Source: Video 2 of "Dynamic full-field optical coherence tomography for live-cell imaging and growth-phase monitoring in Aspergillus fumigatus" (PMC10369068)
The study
The authors use D-FF-OCT, a dye-free interference microscopy method, to image the living mould A. fumigatus (strain ATCC 204305) inside agar and to follow its growth stages, with or without antifungal drugs.

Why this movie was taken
It goes with the live monitoring of filaments, which the paper calls conidiophores or hyphae, without drug. The fungus was grown for 24 h at 30°C on Sabouraud dextrose agar, then imaged at room temperature. Single panel, probably a projection through 50 µm of depth, as in the matching figure. No stain is used: colour codes how fast the signal fluctuates in each pixel (red fast, green intermediate, blue slow movements). The printed clock runs from 00:00 to 02:50, read here as hours:minutes; the matching figure covers only 100 min, so the exact match is not certain. Scale bar 25 µm.

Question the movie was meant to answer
Does the dynamic signal inside the filaments change over time, and if so where and how?

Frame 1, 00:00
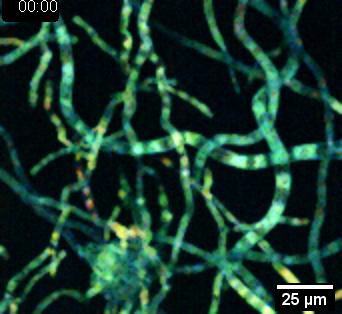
*Aspergillus fumigatus* is growing here as a young mycelium, a network of walled tubes that extend at their tips, branch behind them and are divided by perforated septa. In filamentous fungi generally, motors on microtubules and actin, together with pressure-driven flow, carry vesicles, mitochondria and nuclei through the cytoplasm, while vacuoles enlarge in older compartments. With no stain, contrast comes from scatterers such as organelles moving inside the filaments, so the recording asks whether this internal motion changes over nearly three hours without drug.

At the start the mycelium is already branched and its contents are moving: almost every filament gives a dynamic signal against dark agar. Most filaments are about 3 µm wide, but a few reach 6–7 µm and could be older trunk hyphae or conidiophore stalks. The wide filaments fluctuate mainly at intermediate to slow rates, whereas faster motion marks some thin filaments and the edge of a dense tangle. The tangle encloses a round, patchily active body about 15 µm across, which could be a swollen cell at a germination centre or a young conidiophore head; this species can form such heads inside gel [PMC3764054].

Along the wide filaments, active segments alternate with dim bands several micrometres long. These are too broad to be septa alone, so they are probably vacuoles, whose contents give no dynamic signal in a related method [PMC11595662], or organelle-poor cytoplasm. Filaments crossing in the projection may account for some. One frame cannot show the direction of any transport.

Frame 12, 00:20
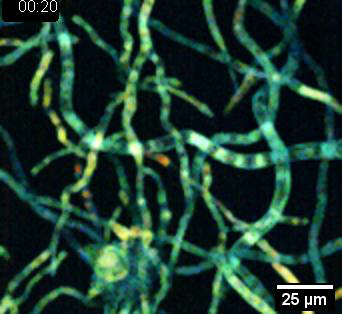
The horizontal wide hypha is carrying its contents along inside walls that stay put. Its row of active segments and dim bands, three of which are arrowed at 00:10, keeps its order while shifting away from the crossing, by about 6 µm in the first ten minutes and 11 µm in the next. The active segment just past the crossing has gone by 00:20, as it would if it had moved on beneath the crossing. Fixed septa cannot do this, which strengthens the case for vacuoles or organelle-poor cytoplasm riding in a slow flow. The bands are closely spaced, so matching any single one across ten minutes remains uncertain. Bands have also changed in the looping trunk, but there no direction can be read. The short loop beside the trunk now shows rounded dark patches with an active rim, as vacuoles would.

The mycelium is also growing: a thin, tapering hypha has extended into empty agar near the upper crossing, roughly 10 µm per 10 minutes. Its relatively fast signal probably reflects vesicle and organelle traffic feeding the tip, though drift into the imaged depth could add to its length. Several other visible tips have not advanced, so growth is uneven.

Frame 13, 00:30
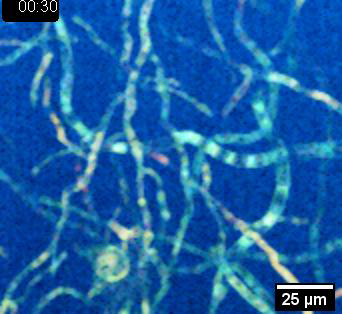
The horizontal wide hypha keeps moving its contents the same way, and the active cytoplasm now sits in more sharply separated packets. Its bands near the crossing have shifted about 4–5 µm further, in order. Between the two thin filaments that cross it, its even signal has given way to a compact, bright plug, just ahead of the spot beneath the first thin filament that was bright at 00:20, so the plug has probably moved out from there. In the outer arm of the upper-right fork an active block has also advanced about 15 µm toward the branch point, with another behind it. The looping trunk alternates bright and dim bands, and the short side loop, which had dark patches with active rims, now has filled bright segments. Vacuoles carried between packets of organelles would explain this pattern.

Activity also rises locally in a thin, straight filament crossing the trunk, which now gives a nearly continuous, relatively fast signal, perhaps from increased organelle traffic. The tapering hypha near the upper crossing has barely advanced, so its earlier growth has paused or left the imaged depth.

The empty agar now also registers slow fluctuation, so the field-wide colour shift and fading of faint filaments cannot be read as fungal slowing.

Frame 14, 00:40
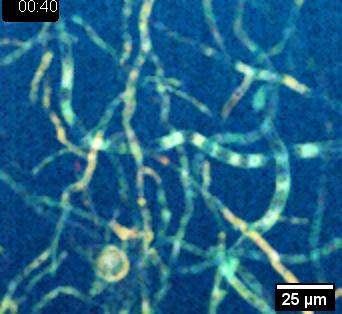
The wide hyphae are moving active cytoplasm along rather than gaining or losing it uniformly. In the horizontal hypha the bands have travelled about 7 µm more, in order. The compact plug between the two thin filaments has left that stretch, and the hypha's crossing with the second thin filament, the next place on its path, is now bright. In the fork's outer arm the active blocks have advanced about 13 µm: the one nearest the end of the arm has left its old place and the one ahead has reached the branch point. Packets in these two tubes can therefore be followed across ten minutes, which favours flow over separate local changes. In the descending trunk, a bright end segment beyond the thin straight filament has faded as the neighbouring junction brightened; this could be one packet leaving as another arrives, but direction is not clear there.

The "looping trunk" may be two overlapping hyphae: a dim gap now separates the horizontal arm from the descending one, and each seems to continue beyond the crossing.

The thin straight filament keeps its fast signal, now with a sharp inner limit, perhaps a septum, so its rise is not one-frame flicker. The round body in the tangle has gained a distinct active rim and fluctuates faster than at the start. The tapering hypha still has not clearly advanced. The agar's tint has partly reverted, so field-wide colour shifts remain uninformative.

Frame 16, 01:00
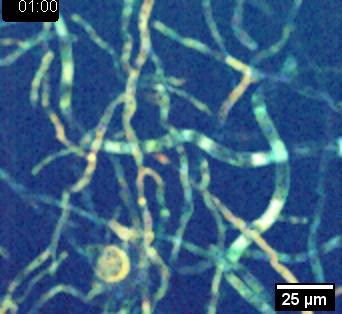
The wide hyphae keep passing active cytoplasm forward in order. In the horizontal hypha the train has moved on by about 11 µm and then 12 µm, and a plug from beyond the crossing has emerged on its near side. In the descending hypha a packet from the junction entered the end segment at 00:50 and by 01:00 lies beyond the thin straight filament, with more material following, so the end segment is refilled by the next packet. At the fork, blocks have gone from the outer arm through the branch point into the opposite inner arm at about 1.5 µm per minute, while the side branch, which is the tapering hypha, has become brighter and faster. Preserved order fits bulk flow carrying vacuoles; motor-driven transport would have to move everything together.

One wide hypha has done the reverse. It ran past the fork, beside the short side loop and on into a curved arc, but since 00:50 it ends bluntly near the fork and the tube beyond has almost lost its signal. A sealed septum with the far side emptying or dying is possible. With it gone, the side loop is revealed as the upper course of the descending hypha, separate from the horizontal one.

The thin straight filament stays relatively fast, but its inner limit has moved back several micrometres, which weakens my earlier septum suggestion. The tapering hypha still shows no clear growth, so internal transport, not tip extension, dominates here.

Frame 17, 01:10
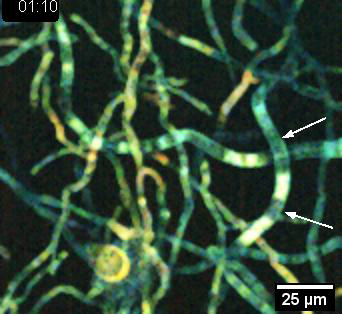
The descending wide hypha has carried two active packets further along its fixed walls. The front one has moved about 13 µm to the lower part of the bend below the crossing, and a second has come up to lie under the thin straight filament. The dim stretch between them, marked by the lower arrow, has come with them; ten minutes ago it was probably hidden where the thin filament crosses. The end segment behind is emptying again as the train leaves it. A vacuole riding between packets of organelles would look like this; a local stop in organelle motion would not shift both packets forward.

In the horizontal hypha the train has moved about 11 µm away from the crossing: the earlier plugs have moved on and one active stretch about 17–19 µm long has come up behind, with a narrow dark line between its two parts. At the upper-right fork, the block in the inner arm has travelled on away from the branch point and the outer arm is empty, while the side branch keeps its fast signal.

The wide hypha that ended bluntly near the fork is still dark beyond that point although the agar is dark again, so its loss of signal is real and not masked by the background. The thin straight filament has lost much of its fast signal on the inner side, so that rise was temporary. The agar's slow signal has dropped sharply, so the general colour change is not fungal.

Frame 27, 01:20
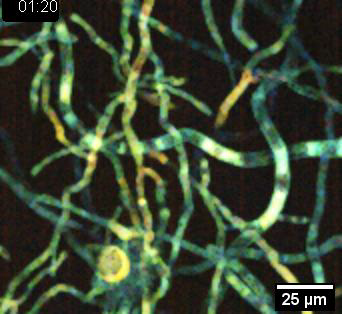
The wide hyphae continue to shift their contents along the tube as ordered trains, and this interval shows it most cleanly. In the descending hypha, both active packets and the dim gap between them lie about 12 µm further up, away from the thin straight filament, in the same order, with the gap slightly narrower. In the horizontal hypha, the active stretch has moved a similar distance away from the crossing, and its narrow dark line has moved with it, so that line is probably a small vacuole or organelle-poor gap rather than a septum.

Preserved order and spacing favour slow cytoplasmic flow carrying vacuoles and organelles together, rather than separate local stops in motion. Net drift is about 1 µm per minute, in keeping with the earlier intervals, though faster or back-and-forth movement between frames would be missed. The driver, whether pressure differences or motor-linked movement, remains unknown.

At the fork the last block has nearly left along the inner arm, while the side branch stays fast and has lengthened by a few micrometres.

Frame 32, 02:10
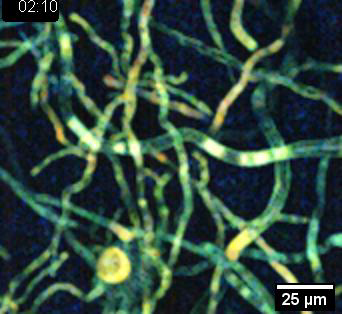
The wide hyphae are streaming their contents steadily along fixed walls, each in its own direction, which rules out specimen drift. In the descending hypha, both packets kept moving up through the bend and left past the crossing. A new plug with faster fluctuation entered the same route from below the junction at 01:40 and by 02:10 its front has reached the thin straight filament, about 34 µm further on, or roughly 1.1 µm per minute. In the horizontal hypha, blocks separated by narrow gaps passed the crossing in order at about 1 µm per minute, continuing away from the descending hypha. Keeping order this long favours bulk flow carrying vacuoles and organelles, probably driven by pressure differences. The new plug's faster signal suggests more mobile organelles inside it.

Tip growth probably continues too: near the central upper crossing, a thin, fast-signalling hypha has lengthened by roughly 15 µm, and a second short one has appeared across the neighbouring filament and extends the other way, though entry into the imaged depth could contribute to both. At the fork, fast activity now also continues from the side branch through the branch point into the arm that runs up past the blunt-ended hypha. That hypha's near side has meanwhile become brighter, while the tube beyond its blunt end stays dark.

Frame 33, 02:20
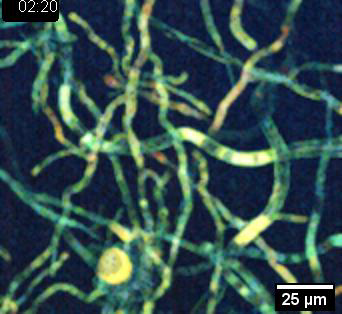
The wide hyphae are still carrying their contents along in bulk, and the sequence is now readable over a longer stretch. In the horizontal hypha, a long active block has rounded the bend at its far end and the smaller plugs behind it have followed in the same order, the block moving about 15 µm. Nearer the crossing, plugs and narrow gaps have shifted the same way by about 10 µm. The tube is narrower beyond the bend, about 4.5–5 µm against 6 µm, so the faster travel there is what one stream passing through a thinner pipe would give. Travel at about 1 µm per minute along a curved tube fits cytoplasmic flow with vacuoles riding in it. Any septa on this route must have open pores, or the train would stop there.

The descending hypha's plug has moved about 9–12 µm and now lies across the thin straight filament, heading toward the bend, independently of its neighbour. Its fluctuation looks somewhat slower, but the agar's tint changed too, so this is uncertain.

The thin hypha that had recently lengthened near the central upper crossing shows no clear advance, so flow here does not produce matching extension at that tip.

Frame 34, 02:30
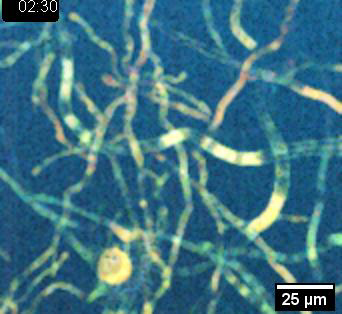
The wide hyphae are still flowing along fixed walls at roughly 0.7–1.1 µm per minute. In the horizontal hypha, the leading block has passed the upper crossing and the segmented block behind has followed about 7–9 µm, with its narrow gaps in order. Beyond the far bend, the long block and the plug trailing it have each advanced about 11 µm, so one train spans most of the visible tube. Its rear now has a concave end beside a dim stretch, as though a rounded vacuole were pressing on the cytoplasm, which supports vacuoles as the spacers.

The descending hypha's plug has moved about 8–11 µm around its bend, keeping roughly its length and showing no further slowing, so the slowing I suspected is unsupported.

Activity has also risen in the thin filament running outward from the fork: about 20 µm now fluctuates fast, where only its outer end did before. Contents may have entered from that end, or organelles there may have become more mobile. The agar's slow signal has surged again, so fading thin filaments are not evidence of fungal slowing.

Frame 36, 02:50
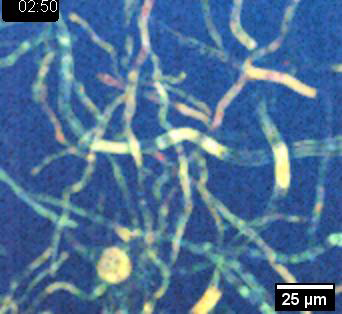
The wide hyphae keep streaming to the end, at speeds close to those seen before. In the horizontal hypha, the leading block moved about 25 µm in 20 minutes and the segmented block about 17 µm in the same order. Beyond the far bend, where the tube is narrower, the small plugs appear to have travelled 1.6–2 µm per minute before leaving view or fading, and dimmer contents followed; earlier contents there moved at up to about 1.7 µm per minute, so this is no clear acceleration. The tube behind the train is nearly empty, probably filled by long vacuoles.

The descending hypha's plug advanced about 23 µm and passed the crossing intact, confirming two separate tubes. Another fast plug has entered below the junction, in the place where that plug itself first appeared at 01:40, so it is probably the next packet on the same route.

The fast segment in the filament outside the fork is now seen as a plug about 33 µm long, whose front reached the branch point as its rear came into view, leaving darkness behind. Its contents therefore entered from the outer end, rather than organelles becoming more mobile in place, and bulk transport extends beyond the two main hyphae.

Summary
*A. fumigatus* grows here as branched, walled hyphae in which moving organelles give the signal. Cytoplasm alternates with quiet stretches, probably vacuoles. In the horizontal wide hypha these packets and gaps move one way in every ten-minute step from 00:00 to 02:50, keeping their order, at about 1 µm per minute. The descending hypha clearly does the same from 00:50, at roughly 0.9–1.7 µm per minute, and the fork passes blocks inward at about 1.5 µm per minute until 01:10. Walls stay put and each hypha has its own direction, which excludes specimen drift. Stretches that empty and refill are successive packets passing. From 01:40 faster-fluctuating plugs follow the same routes and leave dim tubes behind. Such order fits bulk flow through open septal pores, probably pressure-driven, carrying vacuoles along. Between about 00:30 and 01:00 another wide hypha lost its signal beyond one point and never regained it. A few tips lengthened, though entry into the imaged depth could contribute. No complete spore head formed unambiguously.

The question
Yes, the dynamic signal changes, and the movie answers "whether" and "where" clearly. Changes are local: active packets travel along the wide hyphae (throughout), fast plugs follow the descending route (from 01:40) and enter the fork (02:30, 02:50), a thin filament becomes fast and fades again (00:30–01:10), and one hypha falls silent (by 01:00). "How" is answered partly. Preserved order shows that cytoplasm moves along the tubes, but ten-minute sampling hides back-and-forth movement, and neither the driving force nor the organelles are identified. Speeding up or slowing of fluctuation across the whole mycelium cannot be judged, because empty agar changes too (compare 01:10 with 02:50). Drug effects are not tested.

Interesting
1. A round body about 15 µm across in the tangle fluctuates faster from 00:40, with an active rim, then a crescent at 01:10 and activity almost throughout by 02:20. It resembles the conidiophore heads in the companion clips, and this species forms conidiophores inside gel [PMC3764054]. Cytoplasm may be filling a young vesicle seen end-on; a focus change is possible. The change is clear, its identity probable. Test: depth stacks with vacuole and wall dyes, followed to sporulation.

2. A hypha above the fork, continuous at 00:00, ends bluntly from 00:50 onward. Some tens of micrometres of tube beyond fade almost to background, while the near side brightens and neighbours stream. A septum was probably plugged next to an emptying or dying compartment, as Woronin bodies do in this species after injury [PMC5345055]. Good confidence in the loss, moderate in the cause. Test: label septa and Woronin bodies with a viability dye; compare a Woronin-body (*hexA*) mutant.

3. Plugs leave nearly empty tubes, with faint lengthwise lines in the horizontal hypha at 02:50. Long vacuoles, whose contents give no signal in a related method [PMC11595662], may fill old compartments while cytoplasm moves toward growing regions. Moderate confidence for vacuoles, low for purpose. Test: vacuole and mitochondrial markers imaged every few seconds, with osmotic shifts and cytoskeletal inhibitors.

